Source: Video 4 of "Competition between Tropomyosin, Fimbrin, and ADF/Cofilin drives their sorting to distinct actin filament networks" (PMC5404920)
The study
The authors mix purified actin with fission yeast (S. pombe) actin-binding proteins in a flow chamber and film filaments assembling by multi-color TIRF microscopy, to study how tropomyosin Cdc8, fimbrin Fim1 and ADF/cofilin Adf1 affect one another on actin filaments. There are no cells in the movie.

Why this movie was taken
It looks at Adf1, a filament-severing protein, with and without Cdc8. Left column: 1.5 µM actin and 5 µM Adf1. Right column: the same plus 2.5 µM Cdc8, which is unlabeled and so not visible. Top row, green: actin (15% Alexa 488-labeled, from skeletal muscle). Bottom row, cyan: Adf1 (TMR-labeled, an engineered labeling mutant), same fields as above. The clock at bottom right is in seconds, running from 0 to 185 over 38 frames, so about 5 s per frame. Scale bar 5 µm.

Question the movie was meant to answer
Where and when does Adf1 signal appear relative to the actin filaments, and does this differ between the chambers with and without Cdc8?

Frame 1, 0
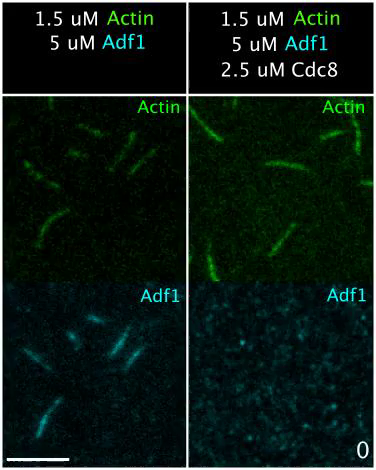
In both chambers, actin monomers are assembling into filaments, which elongate mainly at their barbed ends. Subunits hydrolyse ATP soon after joining and release phosphate more slowly, so older segments are rich in ADP. From other work, ADF/cofilins such as Adf1 bind these ADP segments cooperatively, alter the filament's twist and favour severing at boundaries between decorated and bare actin. Tropomyosin Cdc8 is a coiled-coil that joins end to end into cables along the filament. The experiment asks whether Cdc8 keeps Adf1 off actin, and if so where and for how long.

Without Cdc8, Adf1 is already bound at clock 0, so this is probably not the moment of mixing: each short filament has a matching streak of Adf1. Several streaks are uneven and seem to stop short of one actin end, which could be a young, growing barbed end still rich in ATP or ADP-Pi, although a slight offset between channels could contribute.

With Cdc8, filaments of similar length, roughly 3 µm, show no matching Adf1 streaks, only scattered specks, probably Adf1 on the glass or background. That fits exclusion by unseen Cdc8, but one frame cannot distinguish blocked binding from delayed binding, or from younger filaments.

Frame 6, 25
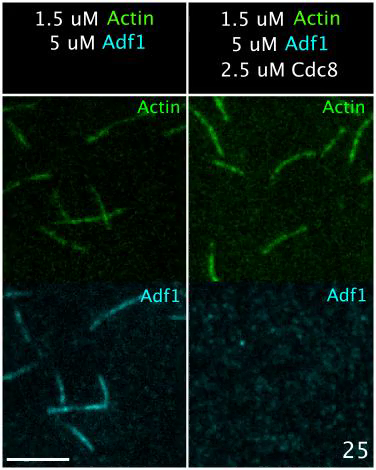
Without Cdc8, actin filaments keep elongating while Adf1 spreads along them but trails the growth. One curved filament that can be followed fairly well lengthens from about 4 to nearly 6 µm and stays decorated over most of its length. At clock 25, several filaments have a micron or more of actin beyond one end of the Adf1 streak, too much for channel offset alone. This strengthens the idea that Adf1 spares the young barbed end until its subunits hydrolyse ATP and release phosphate. Decorated filaments swing and shift a lot, probably because they are loosely tethered, so no break can be assigned confidently to severing.

With Cdc8, filaments also lengthen, by roughly 1 µm, but remain free of detectable Adf1. Their older segments have had 25 s more to age, making youth a weaker explanation and exclusion by Cdc8 more likely, though slow binding remains possible. The brightest Adf1 speck stays fixed off the filaments, consistent with protein stuck to glass.

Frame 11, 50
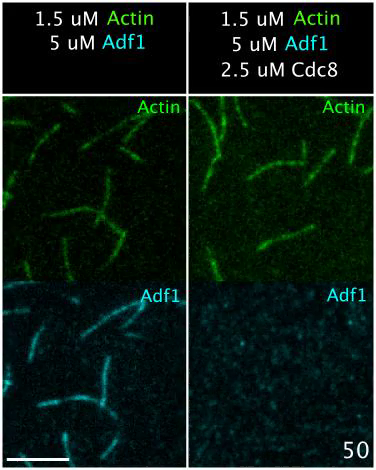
Without Cdc8, Adf1 advances along aging actin while the barbed ends outgrow it. In the tethered cluster, one upright filament's Adf1 streak lengthens from about 2.4 to 3.8 µm, and on its crosswise neighbour a length of actin beyond the junction is now only faintly decorated, then bare. That neighbour grows by about 1.5 µm in these 25 s, so a lag of about 1 µm means subunits acquire Adf1 in roughly 15-20 s. From other work, unassisted phosphate release has a half-time near 100 s [PMC5505869], so Adf1 probably speeds that release as it spreads cooperatively, rather than simply waiting for ADP-actin as I implied earlier. Short decorated pieces appear near the long filament, but they could be severed fragments or filaments settling from solution; no cut is clearly seen.

With Cdc8, filaments grow by nearly 1 µm, somewhat more slowly, and still show no matching Adf1. Segments present at clock 0 are now at least 50 s old, strengthening the case that Cdc8 blocks, or greatly slows, Adf1's first binding.

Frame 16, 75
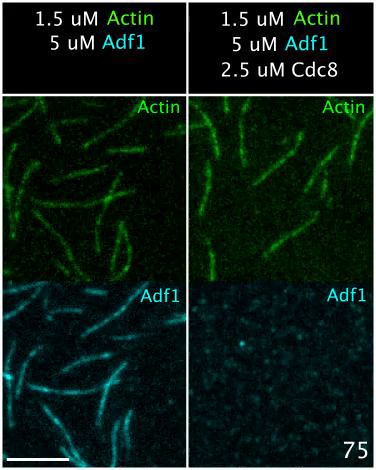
Without Cdc8, growth and Adf1 binding now advance nearly in step. The long crosswise filament and its Adf1 coat each lengthen by about 1 µm, filling in the stretch that was faint at clock 50 while roughly the last micron of actin stays almost bare. Its upright neighbour's coat extends from about 3.8 to 5 µm and again stops more than a micron short of one end. A lag that persists while both fronts move suggests each new segment passes through a brief resistant state, probably ATP- or ADP-Pi-actin, before Adf1 spreads onto it. Many more filaments now crowd this field, most already decorated, so their actin had probably aged elsewhere. They could be severed pieces that regrew or filaments landing from solution; I cannot trace any to a clear break.

With Cdc8, the two central filaments each gain roughly 0.6 µm, and even segments at least 75 s old lack detectable Adf1. Simple delay is becoming a poor explanation, favouring sustained exclusion by Cdc8.

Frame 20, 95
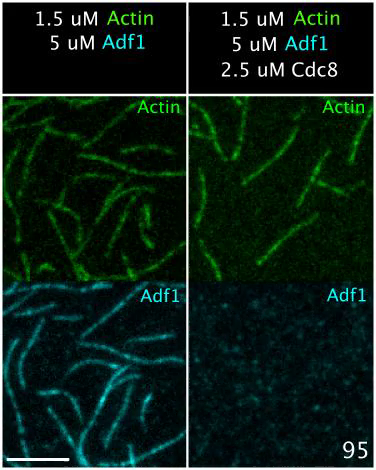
Without Cdc8, Adf1-coated actin now gives its clearest candidate for severing. Between clock 75 and 80 the long crosswise filament is replaced by a decorated piece of nearly 5 µm and a second of about 4 µm that keeps the original bare tip, with a gap in both actin and Adf1. The pieces add up to roughly the original 8.5 µm, then move apart. The break lies behind the growing tip, near a stretch 5-6 µm from the older end where Adf1 was already thin from clock 50 to 75, so the cut may have used a boundary in the coat. By clock 85 the longer piece's new end shows about a micron of nearly bare actin, as expected if severing exposed a barbed end that resumed growth. Two filaments joined end to end and separating could look similar, so this remains probable. The upright neighbour keeps gaining Adf1, reaching over 6 µm by clock 90, while new decorated filaments still land.

With Cdc8, the central filaments gain about 0.5 µm, and none shows matching Adf1 or a clear break, apart from one speck at a tip at clock 95. That fits Cdc8 protecting actin by denying Adf1 a foothold. The bright Adf1 speck off these filaments disappears by clock 80, so it was not permanently fixed, or it bleached.

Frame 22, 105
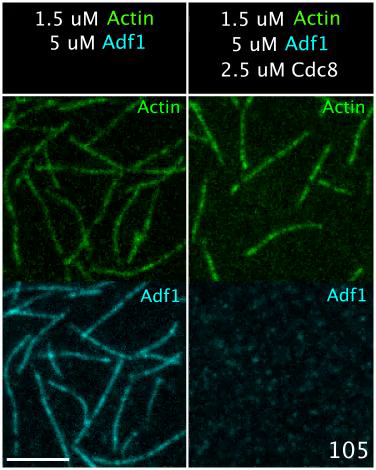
Without Cdc8, Adf1 remains bound along most aging actin while flexible filaments sweep, cross and crowd one another. A decorated piece of about 2 µm appears beside a longer, S-shaped filament between clock 100 and 105. Severing could have released it, but the visible lengths together exceed the filament that was there before, so landing from solution is at least as likely. Near the fork of the crosswise filament, crossings prevent a reliable reading of either growth or breakage.

With Cdc8, nearly all actin still lacks detectable Adf1 after more than 100 s, but the lower central filament now carries a trace. Over clock 95-105 faint Adf1 lies close to one tip, just above background, while the rest stays bare. Speckles of labelled actin keep their distance from that tip as the filament gains about 0.7 µm at the other end, so Adf1 is appearing at the older, pointed end. The upper filament seems to gain well over 1 µm at one end between clock 100 and 105, too fast for subunit addition at the rate seen so far. A short filament probably settled against it or joined end to end, or an end out of the thin TIRF layer came down. Sustained exclusion by Cdc8 still dominates.

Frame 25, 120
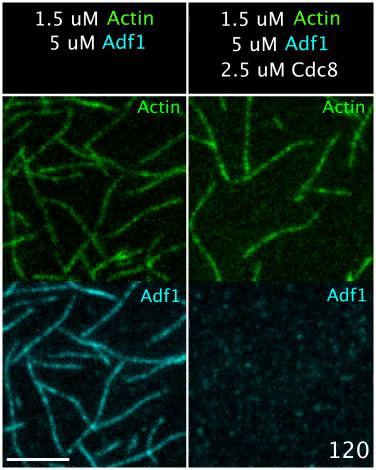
Without Cdc8, Adf1 keeps spreading along actin but still spares one end. The curved lower filament swings from upright to diagonal over 15 s and by clock 120 is coated for most of its length, yet roughly the last micron of actin is bare, probably the barbed end still in ATP or ADP-Pi form. Such swinging, with crossings that change between frames, shows that filaments are held at only a few points, so short decorated pieces that come and go cannot be assigned to severing.

With Cdc8, Adf1 gains a small foothold. A spot about 2 µm from the pointed end of the lower central filament is present at clock 115 and 120 and keeps that place on the actin, and another sits near the older, lower end of the upper diagonal filament. The growing halves stay bare, so Cdc8 still excludes Adf1 from most actin. The upper filament's extra micron at clock 105 is gone by 110, so that was not growth or stable joining. A neighbour extends by a similar amount just then, perhaps capturing a short filament. That neighbour's tip appears continuous with one filament at 115 and another at 120, suggesting brief contacts rather than fusion.

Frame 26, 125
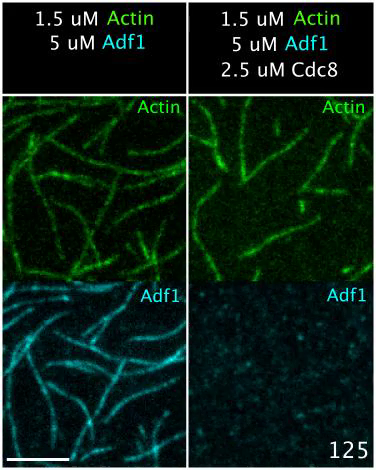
Without Cdc8, Adf1-coated filaments stay flexible and mostly intact, rearranging their contacts within 5 s. Two short crosswise filaments that lay apart now run side by side, bowing around a narrow gap. One coated filament near the top now ends in a fork, more likely two overlapping filaments separating than a cut. No break can be assigned to severing. The lower diagonal filament leaves its crossing, and its Adf1 overhangs the actin at one end while actin overhangs Adf1 at the other. Movement between the two exposures therefore probably exaggerated the bare tip I reported at clock 120, although the lag along better-tethered filaments still stands.

With Cdc8, the curved link between upper filaments has opened, and the diagonal filament's tip now meets the upright one instead. This supports transient contact over fusion. A roughly 1 µm actin piece appears near another junction, probably landing from solution. The Adf1 spot 2 µm from the lower central filament's pointed end persists and brightens a little, and the one near the upper diagonal's older end remains. Adf1 is therefore held on these old segments, but it has not spread, and Cdc8 still keeps it off the remaining actin.

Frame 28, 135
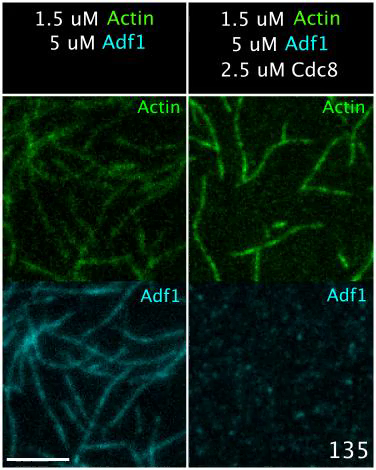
Without Cdc8, Adf1 stays bound along a crowded, mobile filament network. At clock 130 the two crosswise filaments that had run side by side have separated again, and several short decorated pieces meet or cross them, but none can be traced to a cut. By clock 135 both actin and Adf1 are dim and smeared, most likely from loss of focus, so the fading does not show depolymerisation or Adf1 release. Bare tips cannot be judged in this frame either.

With Cdc8, the lower central filament gains roughly half a micron at its barbed end, while its Adf1 spot keeps its place about 2 µm from the pointed end. Spots also sit at one tip of a short crosswise filament and of a filament in the upper-right cluster, so Adf1 is entering at several ends while Cdc8 keeps most actin bare. The roughly 1 µm piece that had appeared by clock 125 drifts down beside the central filament and turns, so it is a loosely held filament rather than a branch. The upper diagonal filament bends to touch another short piece. A filament entering from below advances more than 1.5 µm in 10 s, too fast for growth at the rate seen here, so it probably slid or settled into view.

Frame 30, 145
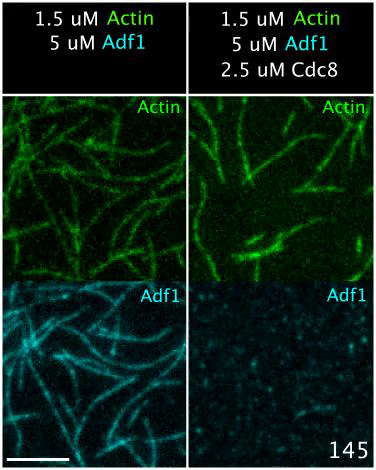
Without Cdc8, Adf1 still coats the actin network. Both signals sharpen again by clock 140, confirming that clock 135 was a loss of focus, not depolymerisation or Adf1 release. Filaments remain long and flexible, crossing and separating within 5 s, so no cut can be traced.

With Cdc8, Adf1 is extending its foothold at the old end of actin. On the lower central filament the spot 2 µm from the pointed end is joined by signal near the tip, and by 145 the two make a broken streak of about 2.5 µm. Adf1 fills toward the pointed end while its edge facing the growing end has not moved, as though Cdc8 blocks spreading in that direction. The streak's outer part overhangs the actin, because the filament moved between exposures. A tip patch in the upper-right cluster also brightens. Most actin stays bare, so exclusion is strong but not absolute. The central filament now looks doubled near its middle, either another filament settled alongside or broken halves overlapping. The short piece touching the upper diagonal filament detaches, another transient contact.

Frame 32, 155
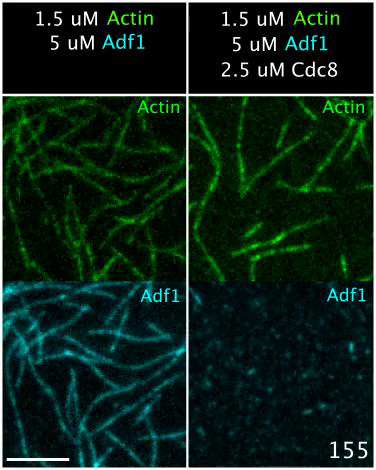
With Cdc8, Adf1 holds its foothold at the old end of the lower central filament. At clock 150 and 155 two Adf1 spots mark the same places on the actin, one about 2 µm from the pointed end and one close to the tip, so the streak at 145 was these sites smeared by movement rather than a burst of spreading. The remaining 6 µm of that filament, including older actin just beyond the inner spot, stays bare, which points to a barrier such as Cdc8 rather than age alone. A tip patch in the upper-right cluster persists, and a new Adf1 streak of about 1 µm roughly follows the upper-left filament at 155, but one frame cannot show stable binding.

The doubled actin has separated into the original filament, still about 8 µm long, and a second one beside it, which argues for filaments settling together rather than severing. On the left, two filaments meet and look continuous at 150 and 155; this could be annealing, but earlier contacts proved brief.

Without Cdc8, Adf1 stays bound along long filaments that keep sweeping and crossing. A short decorated piece now meets the end of an upper crosswise filament, but that filament has not shortened, so severing is not supported.

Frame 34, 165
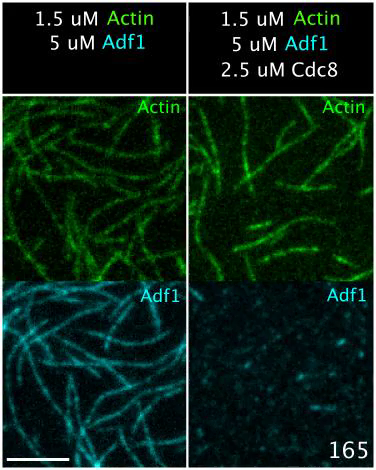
With Cdc8, Adf1 strengthens its small patches on old actin without spreading far. The spots near the pointed end of the lower central filament merge into a streak of up to 2 µm at 160 and 165, which follows the actin even as that filament bends into an S. A new patch appears at the lower tip of a diagonal filament, where it meets a crosswise one; actin speckles show that this tip is not the growing end. A shorter patch near a filament tip in the upper-right cluster also shifts and turns with nearby actin. Pointed ends hold the oldest, ADP-rich actin and end the Cdc8 cable, so either could let Adf1 in while neighbouring Cdc8 checks cooperative spreading. Most actin stays bare after 165 s, so Cdc8 exclusion is strong but leaky. No patch leads to a visible cut.

The left-hand filaments that looked continuous at 155 are separate again by 160, favouring contact over annealing, though a break is not ruled out.

Without Cdc8, Adf1 still coats nearly all the actin. The upper crosswise filament bows but stays intact, so dense decoration alone does not quickly cut it.

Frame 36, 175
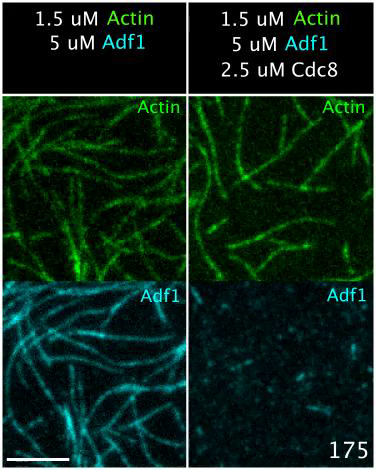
With Cdc8, Adf1 keeps its few footholds without much spreading. The patch on the outer part of the lower central filament stays near 2 µm through clock 170 and 175, although bare actin continues beside it, consistent with neighbouring Cdc8 limiting cooperative binding. The filament still lengthens only at its opposite, barbed end, so this entry site is at the older, pointed end, and actin nearly as old beyond the patch's inner edge remains free. The patch at the diagonal filament's lower tip and a smaller one in the upper-right cluster persist. The long-standing spot near the lower end of the upper diagonal filament has become a streak of about 1.5 µm by 175, so limited local spreading does occur. Nothing breaks beside a patch. The fork below the central filament forms as separate filaments meet, not by branching.

Without Cdc8, Adf1 coats nearly all actin. Two lower filaments bow apart, then converge, so stronger Adf1 signal there probably reflects overlap rather than extra binding. No cut can be traced.

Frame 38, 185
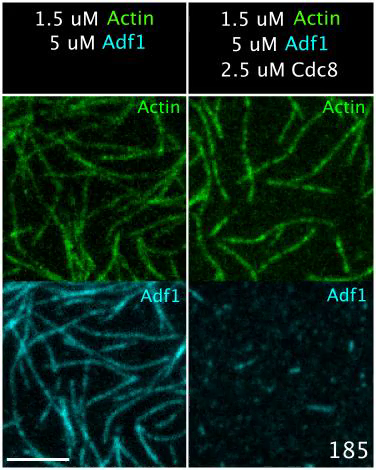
With Cdc8, the Adf1 footholds look like stable binding. The streak along the lower end of the upper diagonal filament persists through clock 185. The patch at the neighbouring diagonal's lower tip turns crosswise as that tip bends, or lies partly on the filament it meets there. The patch on the lower central filament stays near 2 µm with bare actin beside it. On the filaments that can be followed, actin speckles keep their distance from the patched end and new actin is added at the other, so Adf1 enters near pointed ends, on actin laid down before or early in the recording. Cdc8 probably confines it there. No filament breaks at a patch.

Without Cdc8, Adf1 still coats nearly all the actin. A decorated piece of about 2 µm peels off the crosswise filament, where a brighter segment at 175 suggests it lay alongside; the long filament remains, favouring separation over severing. Tight curves and apparent corners appear here but not with Cdc8. From other work, cofilin-decorated actin bends more easily [PMC7961102], although crossings and loose tethering could contribute. Over 185 s, Cdc8's clearest effect is blocking Adf1 binding; its protection from severing is less certain.

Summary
Actin filaments grow in both chambers, and Cdc8 determines how much of each filament Adf1 can bind. Without Cdc8, Adf1 already decorates filaments at clock 0. It then spreads along aging actin while about a micron at one end stays nearly bare, best seen at 0-75 s. That end is probably the growing barbed end, still rich in ATP- or ADP-Pi-actin. By 125-185 s, a crowded, mobile network is coated almost throughout. One filament probably severs between 75 and 80 s, near a thin stretch in its Adf1 coat, but crossings, sliding and filaments arriving from solution hide most other possible cuts.

With Cdc8, filaments also elongate, at about 0.03 µm/s against 0.06 µm/s for a filament followed without Cdc8; single fields cannot say why. They carry no clear Adf1 until about 95 s. Faint signal then appears near pointed ends, is a distinct spot by 115 s, and strengthens steadily into a few patches of up to about 2 µm that move with their filaments while most actin stays bare. Cdc8 probably forms cables that deny Adf1 a foothold along the filament and limit its cooperative spreading.

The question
The movie clearly shows that Adf1's distribution differs between the chambers. Without Cdc8, Adf1 lies along most of each filament from clock 0, trailing one end, and stays bound through 185 s. With Cdc8, actin is essentially free of Adf1 through 90 s, and from about 95-115 s onward Adf1 gathers only in sparse patches. On three filaments that could be followed, speckles in the actin show growth at one end and Adf1 near the other, so binding with Cdc8 starts at or close to the pointed end. Exclusion is therefore strong but incomplete.

Limits remain: filaments move between the two exposures, and Cdc8 is unseen here, although labelled Cdc8 at this concentration coats nearly all the actin in another movie of the study. Protection from severing is not firmly shown. Each condition is one field, so replicates are needed.

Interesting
1. Without Cdc8, Adf1 trails one growing end by about a micron, or roughly 15-20 s of growth. This probably reflects nucleotide state, with Adf1 itself speeding phosphate release, whose unassisted half-time is near 100 s [PMC5505869]. I am fairly confident of the lag, less of the cause. Preformed ADP-actin or added phosphate, with labeled ends, would test it.

2. With Cdc8, Adf1 enters near pointed ends and stays there. On one filament two spots, about 2 µm from the tip and at the tip, merge while the edge facing the growing end hardly moves for 70 s, although actin just beyond it is also over 150 s old. Age may set where Adf1 starts, and Cdc8 where it stops. I am confident of the location, less of the cause. Labeled Cdc8 and varied Cdc8 concentrations would show whether patches fill gaps, displace cable ends or eventually lead to cuts.

3. Densely coated filaments bend tightly yet rarely break visibly. From other work, cofilin-saturated actin is more flexible and more stable than partly decorated actin, which severs at boundaries [PMC7961102]. The one likely cut here lies near a thin stretch of coat, which fits. I am moderately sure of the bending, less of the mechanism, because tethering and crowding differ. Sparse, equally tethered filaments across Adf1 concentrations would allow persistence length and severing rate to be measured.

